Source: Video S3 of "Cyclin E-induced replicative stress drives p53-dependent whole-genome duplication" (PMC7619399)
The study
The authors raise cyclin E1 levels in cultured human cells with a doxycycline-inducible gene, follow the cell cycle in single living cells, and compare cells with and without the p53 gene.

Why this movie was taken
It belongs to the comparison of p53-positive and p53-knockout hTERT-RPE1 cells (untransformed human retinal epithelial cells) induced to express cyclin E and imaged for 96 h. The text cites Videos S3 and S4 together; this one is probably the p53-positive line, but the file has no caption, so genotype, and whether an uninduced segment is included, are unsure. Phase contrast is merged with FUCCI(CA)2 nuclear reporters: mCherry-Cdt1 fragment (red) and mVenus-geminin fragment (green). Red only marks G1, green only S, both (yellow) G2. There is no histone marker in this line. Single panel, 20x objective, one image every 20 min. The first usable frame is stamped 24:00:00 (read as h:min:s). Scale bar 30 µm.

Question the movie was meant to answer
How do individual cells move through the cell cycle in this condition, and what happens to the reporters, nuclei and cell shape over time?

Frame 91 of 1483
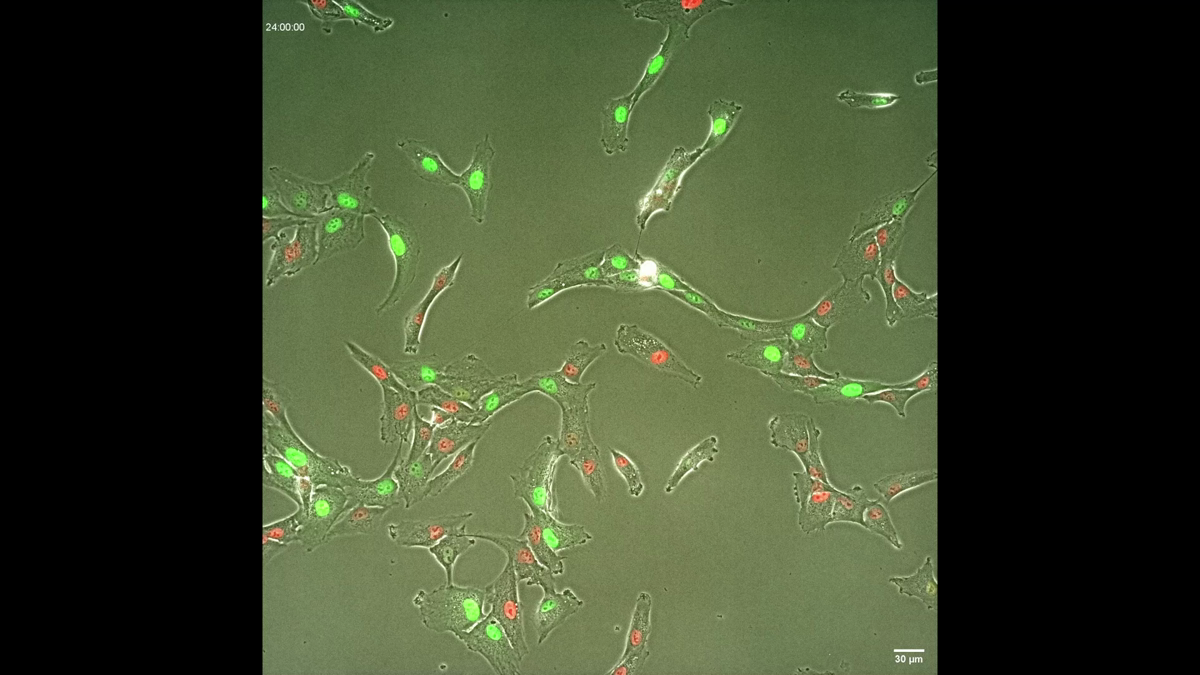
These are untransformed retinal epithelial cells in which two degradation systems report cell-cycle phase. In G1, APC/C-Cdh1 destroys the geminin fragment while the Cdt1 fragment accumulates. At S-phase entry, CRL4-Cdt2, working at replicating DNA, destroys the Cdt1 fragment as geminin builds up; Cdt1 returns in G2, so both coexist until division. Cyclin E1 normally peaks at G1/S, where with CDK2 it inactivates Rb and fires replication origins. Excess cyclin E is known to force early S entry and cause replication stress. The opening title, "RPE1 WT", names cells with intact p53 and no doxycycline, so this segment is very probably the uninduced baseline.

The population is cycling asynchronously: geminin-only (S) and Cdt1-only (G1) nuclei are about equally common, even among touching neighbours, and few nuclei carry both. Geminin varies from faint to intense, probably reflecting early to late S. Two small Cdt1-positive nuclei lying along one slender strip are probably recent daughters. Most cells are flat and spread, with oval nuclei and ample free space, so crowding is unlikely to be restraining proliferation. One rounded, phase-bright cell could be mitotic or dying.

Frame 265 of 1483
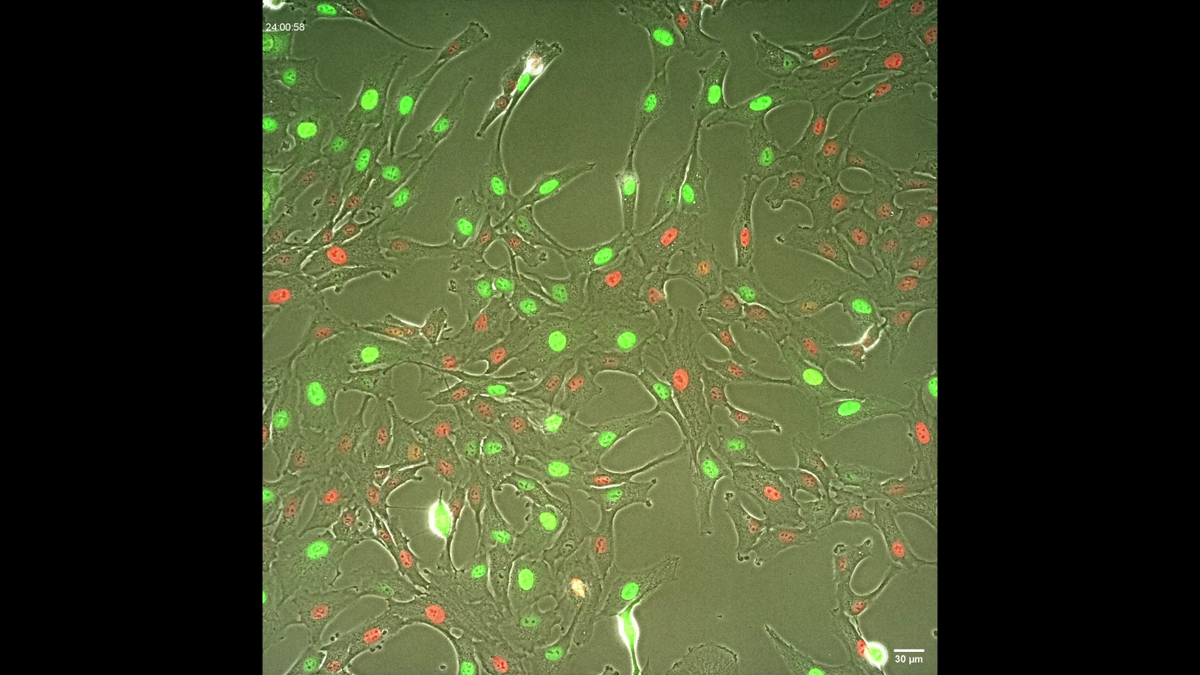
The population keeps proliferating: nuclei roughly double over about 19 h, and sparse groups become a loosely connected sheet, though migration into the field may add cells. Division contributes directly. Several cells round up with geminin filling the whole cell, as expected once the nuclear envelope breaks down. Elsewhere, a phase-bright doublet lacking strong geminin fits late mitosis, after APC/C destroys the reporter.

Geminin-positive and Cdt1-only nuclei remain intermixed, so there is no synchronous arrest. Many dim Cdt1 nuclei are probably recently born G1 cells, whereas the larger, brighter ones may have spent longer in G1; p53-p21 arrest is possible but not shown. In other unperturbed RPE1 work, damage arising in S phase raises p21 and holds some daughters in G1 (PMC5364389). One shrunken, bright body carrying both signals is probably dying. Nuclei with both reporters remain rare, so weak Cdt1 in G2 may be masked by strong geminin, and "geminin-only" may include G2 cells.

The last clock field rises by one per 20-min image.

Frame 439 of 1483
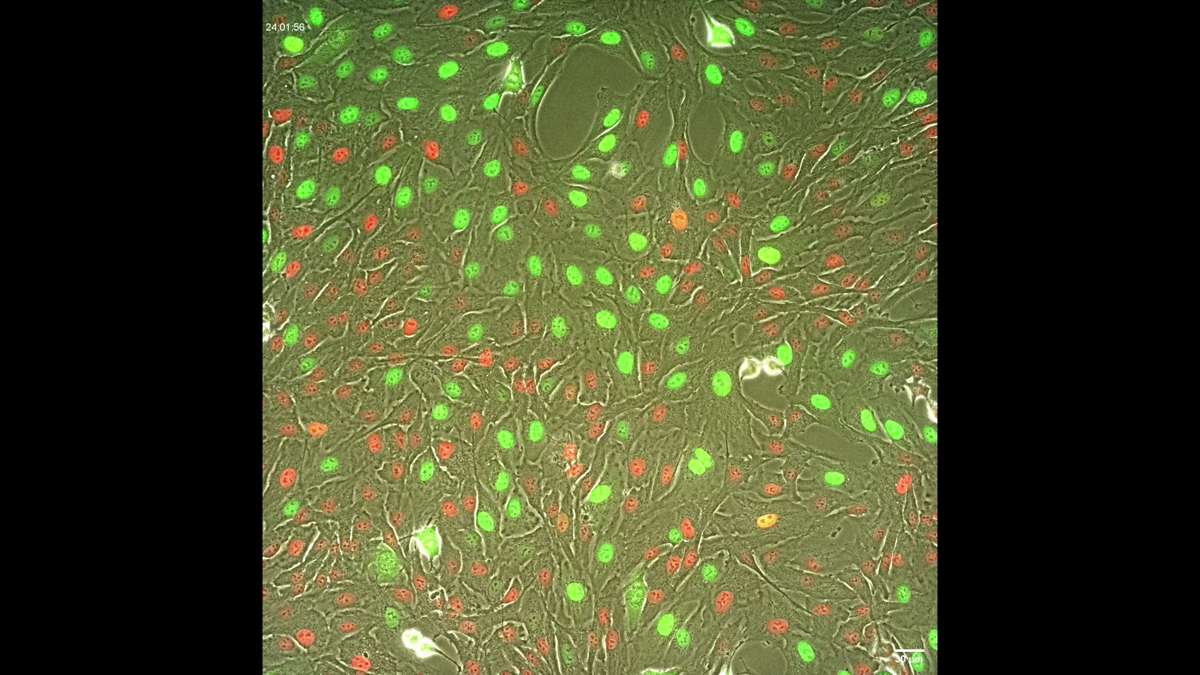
The population continues to proliferate and nearly closes the sheet. Nuclei roughly double in about 19 h, gaps shrink to a few cell-free islands, and cells become narrower and more aligned. Geminin-positive cells first dominate much of the left side. Many then round up with geminin throughout the cell or appear as geminin-poor, phase-bright doublets, and small, dim Cdt1 nuclei come to outnumber geminin nuclei there. That order fits a loosely synchronous wave through S/G2 and mitosis, with APC/C clearing geminin and daughters entering G1. Crowding, which raises p27 in other epithelia, or p53-p21 could now be prolonging G1; one reporter snapshot cannot distinguish these from recent birth.

Nuclei carrying both reporters arise in two ways. Some large geminin nuclei gain Cdt1, as expected in G2. Two large nuclei do the reverse: they stay Cdt1-only for many hours, then gain weak geminin over about the last 4 h without losing Cdt1. APC/C has probably slackened there before CRL4-Cdt2 is engaged, so replication has apparently not begun. One lobed geminin nucleus may reflect faulty division, or overlapping nuclei.

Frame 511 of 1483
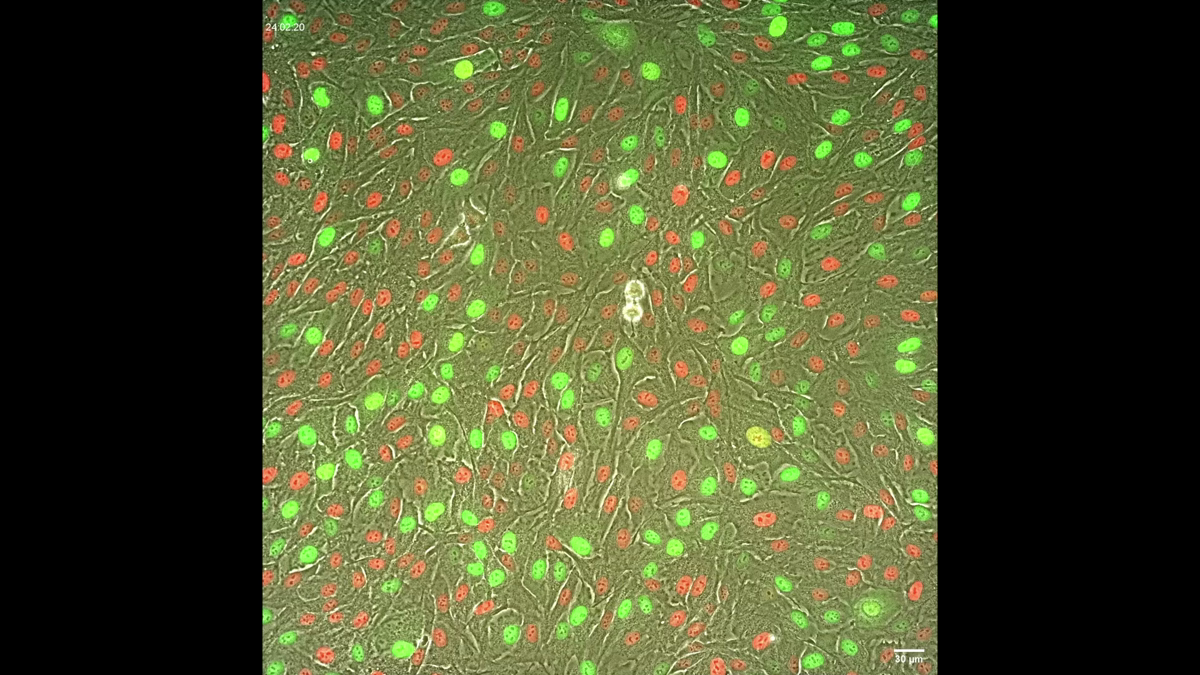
A brief geminin rise does not commit these cells to S phase. The two large Cdt1 nuclei that had gained weak geminin lose it again within about 4 h, so each pulse lasts roughly 8 h, while Cdt1 stays high and the nucleus stays single, large and little changed in size. Without Cdt1 loss there is no sign of replication, so this was neither normal S entry nor G2 exit. APC/C-Cdh1 was probably weakened and then restored, perhaps by p21, as an aborted S entry.

A third large nucleus behaves differently. It goes from geminin-rich to mixed as Cdt1 accumulates over many hours, then its geminin begins to fade without rounding. In other RPE work, DNA damage makes G2 cells exit through p53-p21 and APC/C-Cdh1, which destroys G2 proteins (PMC5418196). Spontaneous replication damage could do the same here.

Most cells still cycle. Many round up and divide, small Cdt1 nuclei replace the central geminin-rich group, and the sheet closes over its gaps. Geminin nuclei become common again in the lower half, once rich in Cdt1, so many daughters there have probably re-entered S phase despite crowding.

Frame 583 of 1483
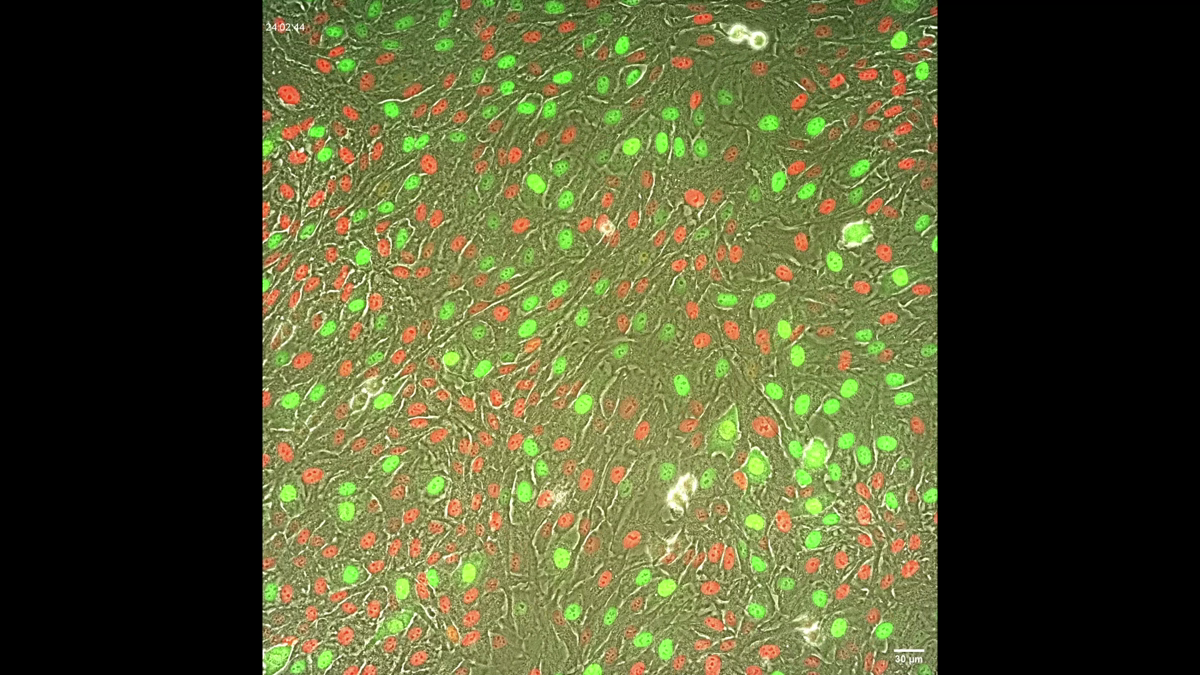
Nuclei carrying both reporters now resolve in two opposite directions, so the mixed state alone does not identify G2. The large mixed nucleus right of centre loses its remaining geminin within about 2 h and stays a single, large Cdt1 nucleus to the end of these 8 h, supporting G2 exit without division. In contrast, a smaller Cdt1 nucleus nearby gains geminin, passes through the mixed state and then loses Cdt1. That order fits S entry: APC/C-Cdh1 shuts off, then CRL4-Cdt2 destroys Cdt1 once replication begins.

Most cells keep cycling. Geminin-rich cells in the lower half round up and divide, and Cdt1 nuclei become commoner there. Upper-left cells, previously mostly Cdt1-positive, gain many geminin nuclei, so crowding has not stopped S entry. Three close neighbours now have geminin throughout the cell, probably entering mitosis together.

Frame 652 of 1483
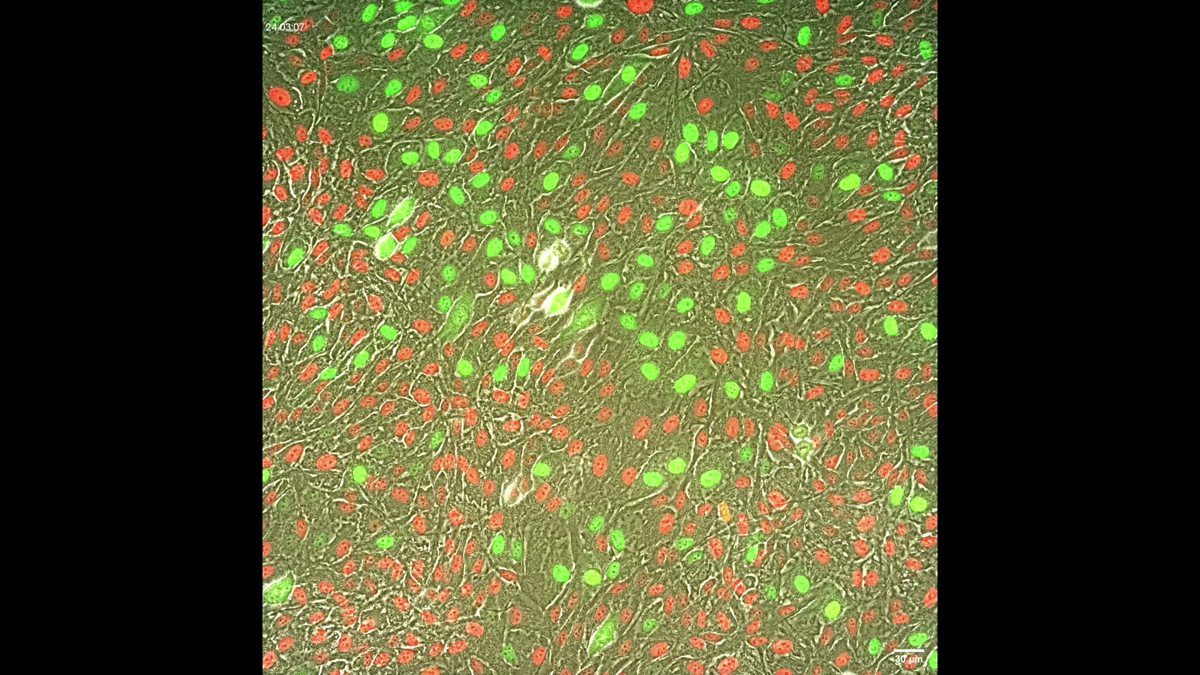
The cells are passing through S and G2 in patches, and the G1 share is rising as each patch divides. In the centre, speckled, dim geminin nuclei become bright and evenly filled over roughly 8 h, as expected when APC/C stays off through S and G2. Cells there then round up with geminin throughout, and phase-bright, geminin-poor figures follow. The three neighbours thought to be entering mitosis lose their whole-cell geminin; the two best seen form doublets and then paired small Cdt1 nuclei within about an hour.

The mixed state has a third outcome: one geminin-rich nucleus above centre gains Cdt1, then rounds and gives way to a phase-bright, geminin-poor figure, so Cdt1 return can probably precede normal mitosis. By contrast, the nucleus right of centre that left G2 stays large, single and Cdt1-positive throughout. So does the lobed Cdt1 nucleus above centre, the one whose geminin pulse had subsided about 20 h before. Both are compatible with durable p53-p21 arrest.

Small Cdt1 nuclei now dominate the crowded lower left. They could be newborn G1 cells or cells held there by crowding or p21; re-entry into S would tell these apart.

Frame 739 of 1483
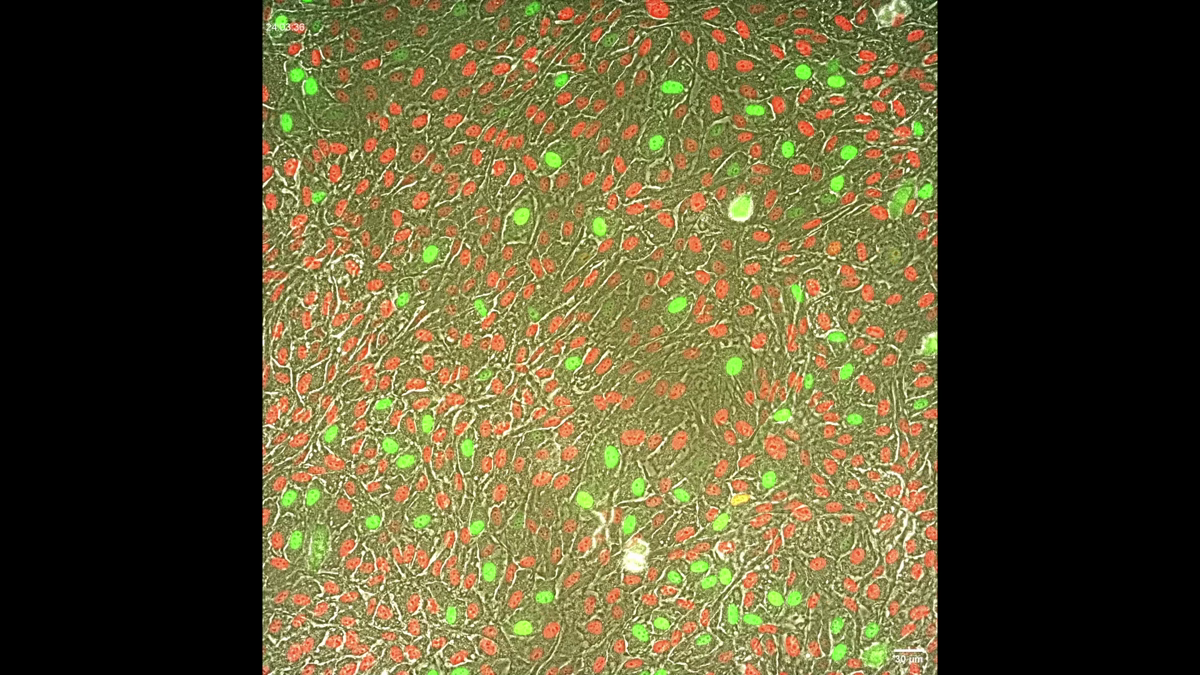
The G1 share rises sharply as the central S/G2 group finishes dividing. Over about 10 h, most of those geminin-rich nuclei give way to rounded cells, then phase-bright doublets with little geminin, then small, dim Cdt1 nuclei that later brighten. Once APC/C-Cdh1 is active, daughters accumulate Cdt1 while keeping geminin low.

Re-entry into S continues but is patchy. Geminin nuclei, some in neighbouring pairs, multiply at lower right and appear near the lower left edge, while the most crowded lower-left cells mostly stay Cdt1-positive. Crowding or p53-p21 is probably lengthening G1 there, though newborn cells have had little time to re-enter.

Two touching upper-left cells make opposite choices from G2. The larger gains Cdt1 over hours, then rounds, loses geminin and leaves two small Cdt1 nuclei within about an hour. Its neighbour loses geminin over about 3 h without rounding and stays a single Cdt1 nucleus, a spontaneous G2 exit. The two large, single Cdt1 nuclei persist, strengthening the case for durable arrest. One small nucleus at lower right carries both reporters throughout, too long for an ordinary G1/S transition; it may be stalled or failing.

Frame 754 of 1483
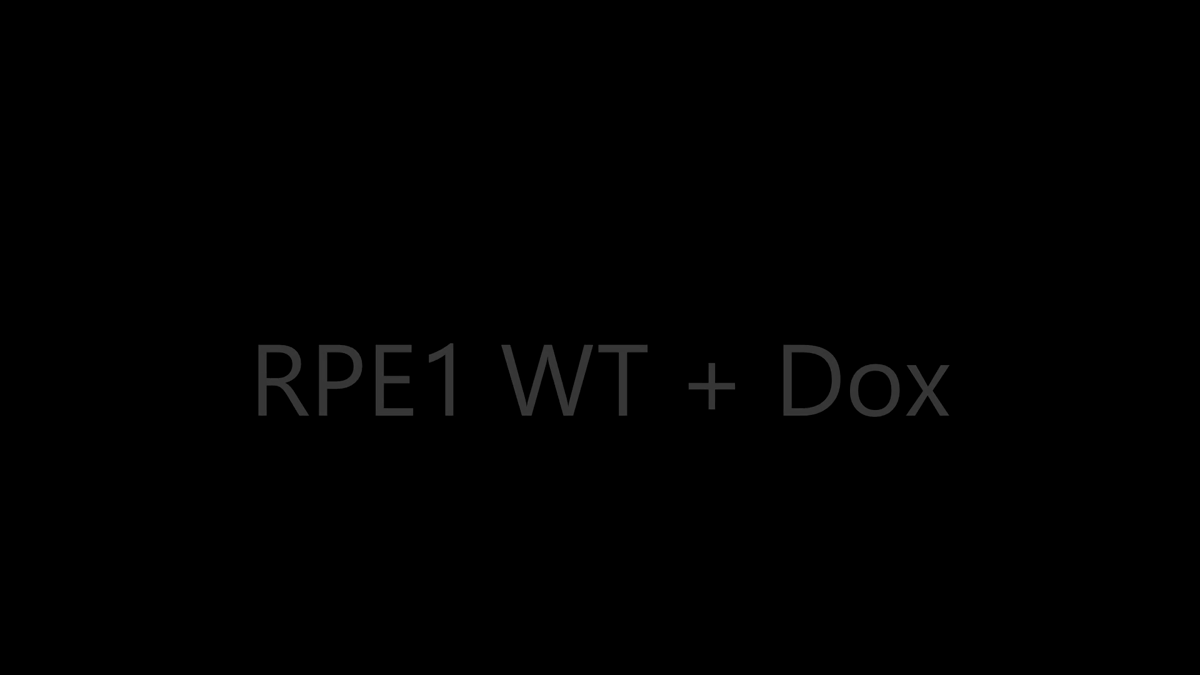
No cells are visible in this interval. A title card introduces wild-type RPE1 cells with doxycycline, so p53 is presumably intact and the coming cells are induced to express cyclin E1. The first segment's title named the same cells without doxycycline, so what has been seen so far is very probably the uninduced baseline.

That baseline is repeated S/G2 waves, divisions and a growing G1 share in a closing sheet, with nuclei increasing about eightfold in 72 h. Nuclei clearly carrying both reporters stay at or below about 4%, and cells round for division for less than about an hour. The few cells that left G2 undivided therefore reflect spontaneous events. In other unperturbed RPE1 cells, damage from S phase raises p21 through p53 in G2 (PMC5364389), a possible cause; leaky cyclin E expression is another.

This sets the test for induction: if excess cyclin E causes enough replication stress to engage p53-p21, geminin loss without division and large, single Cdt1 nuclei should become common, and the sheet should fill more slowly.

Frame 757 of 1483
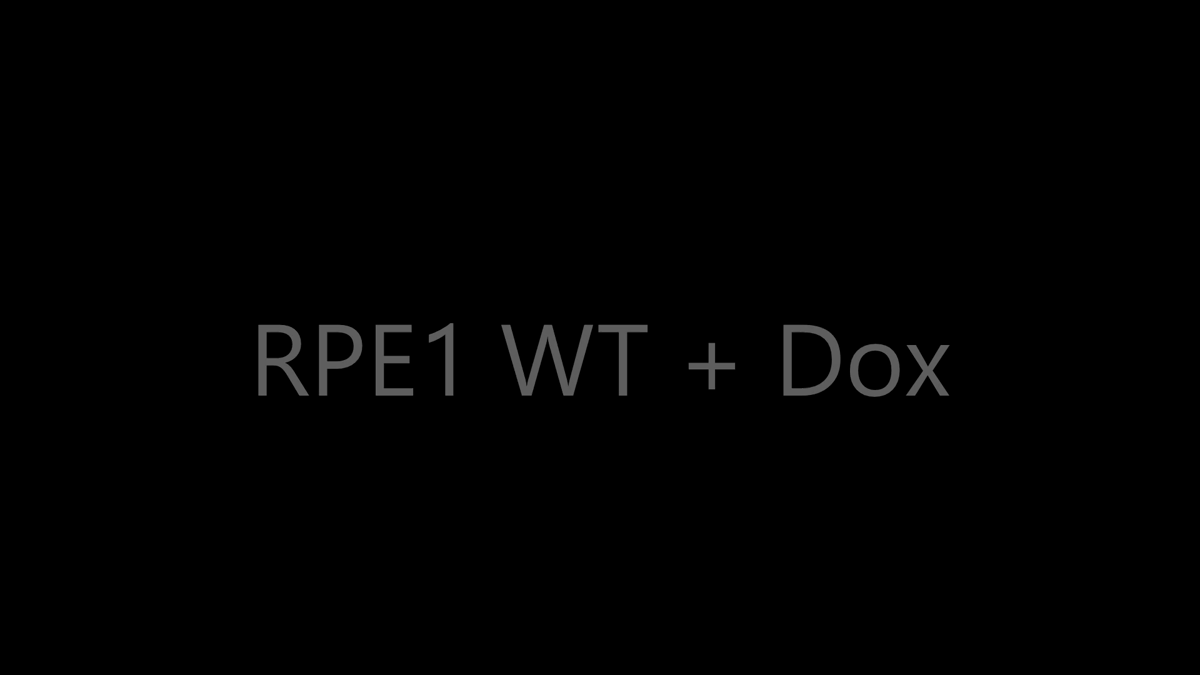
No cells are visible in this interval, only the title card for wild-type RPE1 cells with doxycycline, so there is no new biological evidence about how the cells respond to cyclin E1. The comparison with the preceding cells, titled without doxycycline, still waits for the induced population to appear. When it does, its first state will need care: if imaging again begins about a day into the experiment, cyclin E1 may already have been acting through a cycle or so, and any differences in cell number, nuclear size or Cdt1 and geminin share could already reflect that history or simply different seeding. The stronger test will be the fate of single cells, above all whether geminin-rich nuclei round up and divide or lose geminin undivided.

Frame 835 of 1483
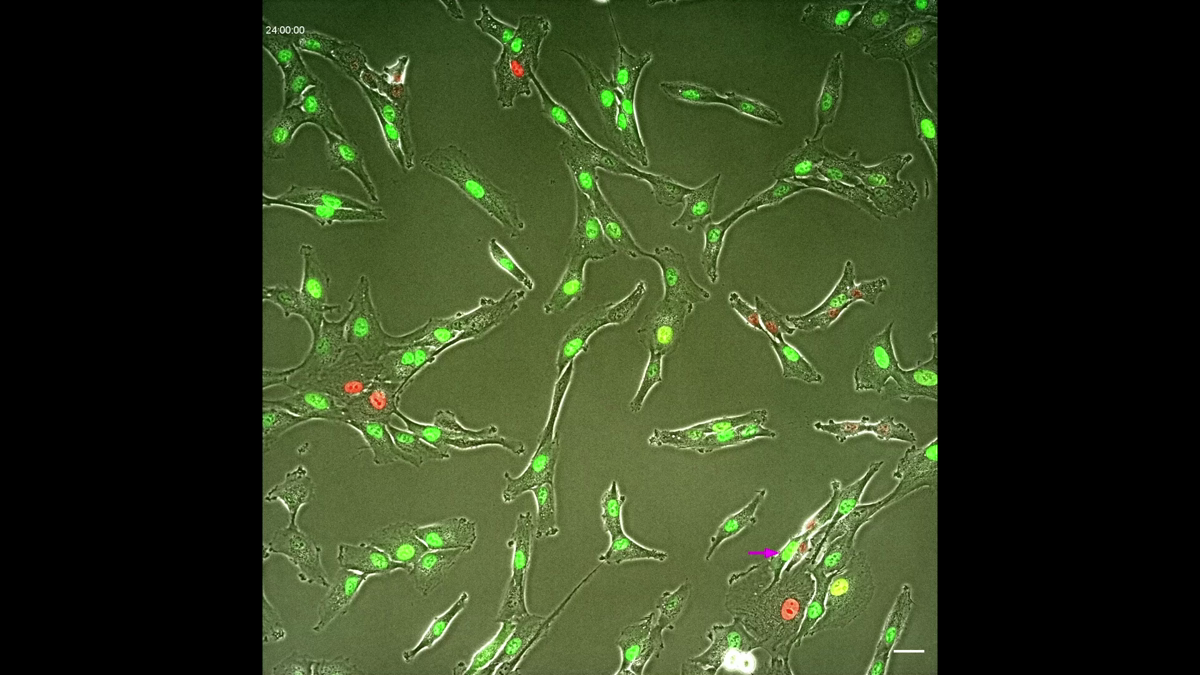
Induced cells are now visible, and most are in S or G2: geminin-only nuclei make up about 85%, far outnumbering Cdt1-only ones, whereas the two were about equal when the uninduced cells first appeared at the same clock time. Excess cyclin E-CDK2 would produce this by inactivating Rb and APC/C-Cdh1 early, shortening G1, and by causing replication stress that lengthens S. Many geminin nuclei are dim and speckled, resembling the control nuclei that later brightened, so many cells may be in early S. A single frame cannot separate a short G1, a slow S and chance synchrony.

Division has not been abolished: several pairs of small, dim Cdt1 nuclei in slender cells are probably newborn daughters, and one phase-bright doublet fits late mitosis, or death.

About four intense Cdt1 nuclei, some in broadly spread cells, could be the first cells held by p53-p21, possibly after leaving G2 undivided, or simply in G1. Nearby, a large nucleus carries both reporters, consistent with G2. Its fate, and that of the arrowed geminin-rich cell, will test this.

